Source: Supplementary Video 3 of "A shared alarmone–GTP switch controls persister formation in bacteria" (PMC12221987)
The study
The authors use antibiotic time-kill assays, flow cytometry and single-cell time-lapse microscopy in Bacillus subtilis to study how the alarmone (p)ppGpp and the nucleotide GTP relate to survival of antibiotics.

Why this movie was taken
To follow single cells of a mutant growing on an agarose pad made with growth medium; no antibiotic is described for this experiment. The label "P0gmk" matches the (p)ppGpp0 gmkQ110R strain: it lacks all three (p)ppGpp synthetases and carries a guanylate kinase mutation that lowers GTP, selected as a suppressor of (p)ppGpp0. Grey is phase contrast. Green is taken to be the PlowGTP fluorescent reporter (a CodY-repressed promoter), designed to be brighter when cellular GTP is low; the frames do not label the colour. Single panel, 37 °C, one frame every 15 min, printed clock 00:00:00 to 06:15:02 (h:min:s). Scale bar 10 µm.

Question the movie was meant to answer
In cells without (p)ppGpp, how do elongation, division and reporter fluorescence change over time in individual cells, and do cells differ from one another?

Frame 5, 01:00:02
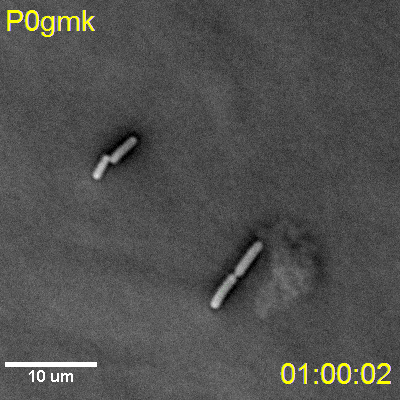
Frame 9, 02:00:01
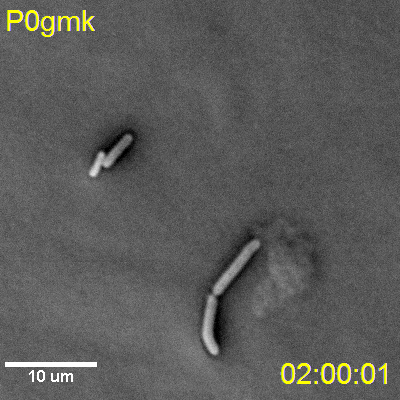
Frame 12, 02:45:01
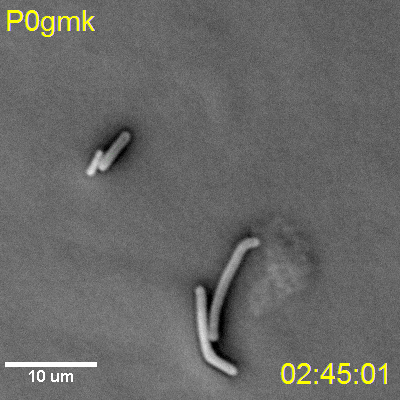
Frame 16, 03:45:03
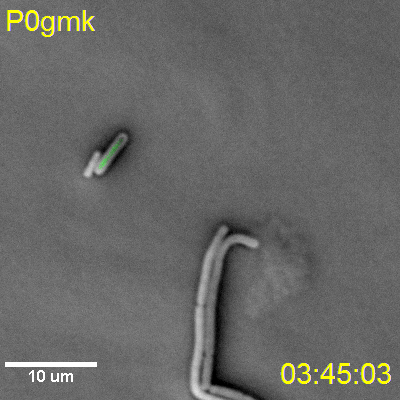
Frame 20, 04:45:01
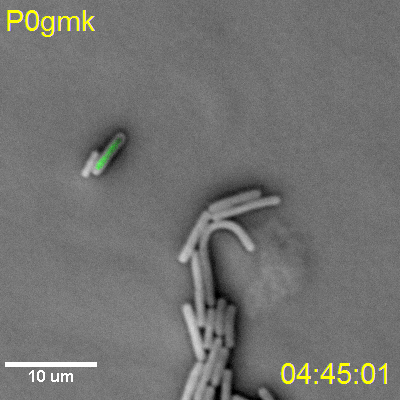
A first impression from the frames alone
Slow growth comes before reporter, and full arrest comes after it. Seen: the cell already grows far more slowly than the other pair by 02:00, shows a trace of PlowGTP at 02:45, is clearly lit at 03:00, and elongates almost not at all after 03:45. Inference: lowered GTP, or loss of branched-chain amino acids sensed by CodY, may deepen an arrest it did not begin. Alternatively, constant leaky expression becomes visible only because dilution has faded. Reporter maturation delay means the true promoter change could be earlier than the signal, so the order is less secure than it looks.

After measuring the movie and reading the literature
Slow growth seen before reporter light, then arrest
In one bacterium lacking the alarm molecule (p)ppGpp, growth fell behind its neighbours well before a low-GTP reporter became visible and stopped within about an hour after, but the movie cannot tell whether the reporter switched on or just built up as growth slowed.

First, what could not be shown. The movie does not separate a promoter switching on from steady leakage that builds up as growth slows: constant production fits slightly better than a step by AIC (151.9 versus 153.6). The green display is clipped to zero below a floor, so its first appearance is not promoter onset. There is no GTP measurement, CodY-blind promoter or recovery test. Everything rests on one cell.

What is seen: the larger sister grows from 2.85 to 5.3 um without dividing. Its elongation falls from 0.24/h in the first hour to 0.18, 0.14 and 0.06/h, then to zero from 4:00. Green is a few pixels at 2:45 and clear at 3:00. The growth bend lies at about 3.1 h (2.8-3.3), so visible light and the main stop nearly coincide, with a small tail. One correction to the first reader: in hour 1 this cell is no slower than the fast pair (0.22/h); they part from 1:00, when the fast pair reaches about 0.5/h.

The paper plots a trace labelled as this cell. There the cell already grows at only 0.003-0.005/min while GFP is flat for 30 min; GFP rises from 45 min and length plateaus at 135 min. Production per length in that trace rises several-fold, which argues for some real activation. This support is conditional: plotted lengths (4.0-7.15 um) and clock do not align uniquely with my measurements.

The text says elongation slows as reporter activity rises, and the Extended Data Fig. 8 caption says GFP rises first in all trajectories. Panel 8j appears to be the same trace begun at 60 min, leaving out the slow hour. Of three mutant traces, one clearly shows slow growth with flat GFP, one is marginal, and in one growth falls as GFP rises. The single wild-type cell in Video 2 lights abruptly in a growing lineage.

Best reading for this cell: it failed to speed up after plating for an unknown reason and accumulated reporter as it ran down. Slow growth before visible light is secure; before the true reporter rise, likely (about 70%); the cause is untested. The reporter is built to track GTP, but that was calibrated in wild type. The nearest independent work shows that slower growth alone can raise protein levels in B. subtilis (PMC5289222). The result is largely in the source paper; what remains is a caveat about order from one cell.

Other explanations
1. Constant leaky expression with fading dilution. For: fits the movie as well as switch-on (AIC 151.9 versus 153.6), and the displayed rise is near-linear. Against: frames 9-12 are dark where the model predicts 1, 11, 20, 30 units (observed 0, 1, 0, 5); constant production also misses the published trace (216-227 predicted at 30 min versus about 170). Dark sister argues only weakly, as it may be inactive. About 35% as sole cause.
2. Reporter rise truly precedes slowing, hidden by floor and GFP maturation (authors' order). For: the floor corresponds to about 300 or 495 published units depending on alignment; plotted GFP rises 90 min before the plateau; in mutant trace ED 8l GFP rises as growth falls. Against: in the published trace growth is already slow with flat GFP. About 25% for the initial slowing; favoured for the final stop in the published trace.
3. Dying or damaged cell. For: near-inert sister, no viability or recovery test. Against: it goes on gaining reporter for 3 h. Not excluded; overlaps with the best reading.
4. Spotting lag. For: both pairs equally slow in hour 1. Against: does not explain divergence after 1:00.
5. Focus or illumination drift. Background rises 72 to 128 and green dips in three frames, but length is stable after 4:00; it cannot create the order.

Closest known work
Nearest: PMC12221987 (source, opened). Same cell by its own labelling, same slowing and reporter rise; differs in not discussing slow growth before the rise. What is left as new: only that remark, in 1 cell.
PMC11722536 (preprint, opened): same wording.
PMC5289222 (opened): nearest independent work. In starving B. subtilis, slower growth raises phosphorelay protein concentrations through reduced dilution and volume; same principle as rival 1, different circuit and condition.
PMC4738310 (opened): E. coli without ppGpp still forms persisters, and proteins that reduce growth raise them; population level, no order.
PMC5296605 (opened): rrnB P1 reporter marks persisters without ppGpp and follows ATP; no single-cell order in passages read.
PMC6853874, PMC9173625 (openings only): synthetase-dependent heterogeneity in B. subtilis.

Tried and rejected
Two-capsule fit failed. Red-channel length after 4:00 failed because overlay lowers red; replaced by maximum-channel profile. Fast-pair segmentation usable only to 2:00. No unique alignment of movie and Fig. 3f. Constant versus step production not separable in the movie; I had earlier leaned more on the published trace for this and have lowered those odds. First green frame as promoter onset rejected. Five searches found no independent report of this order.

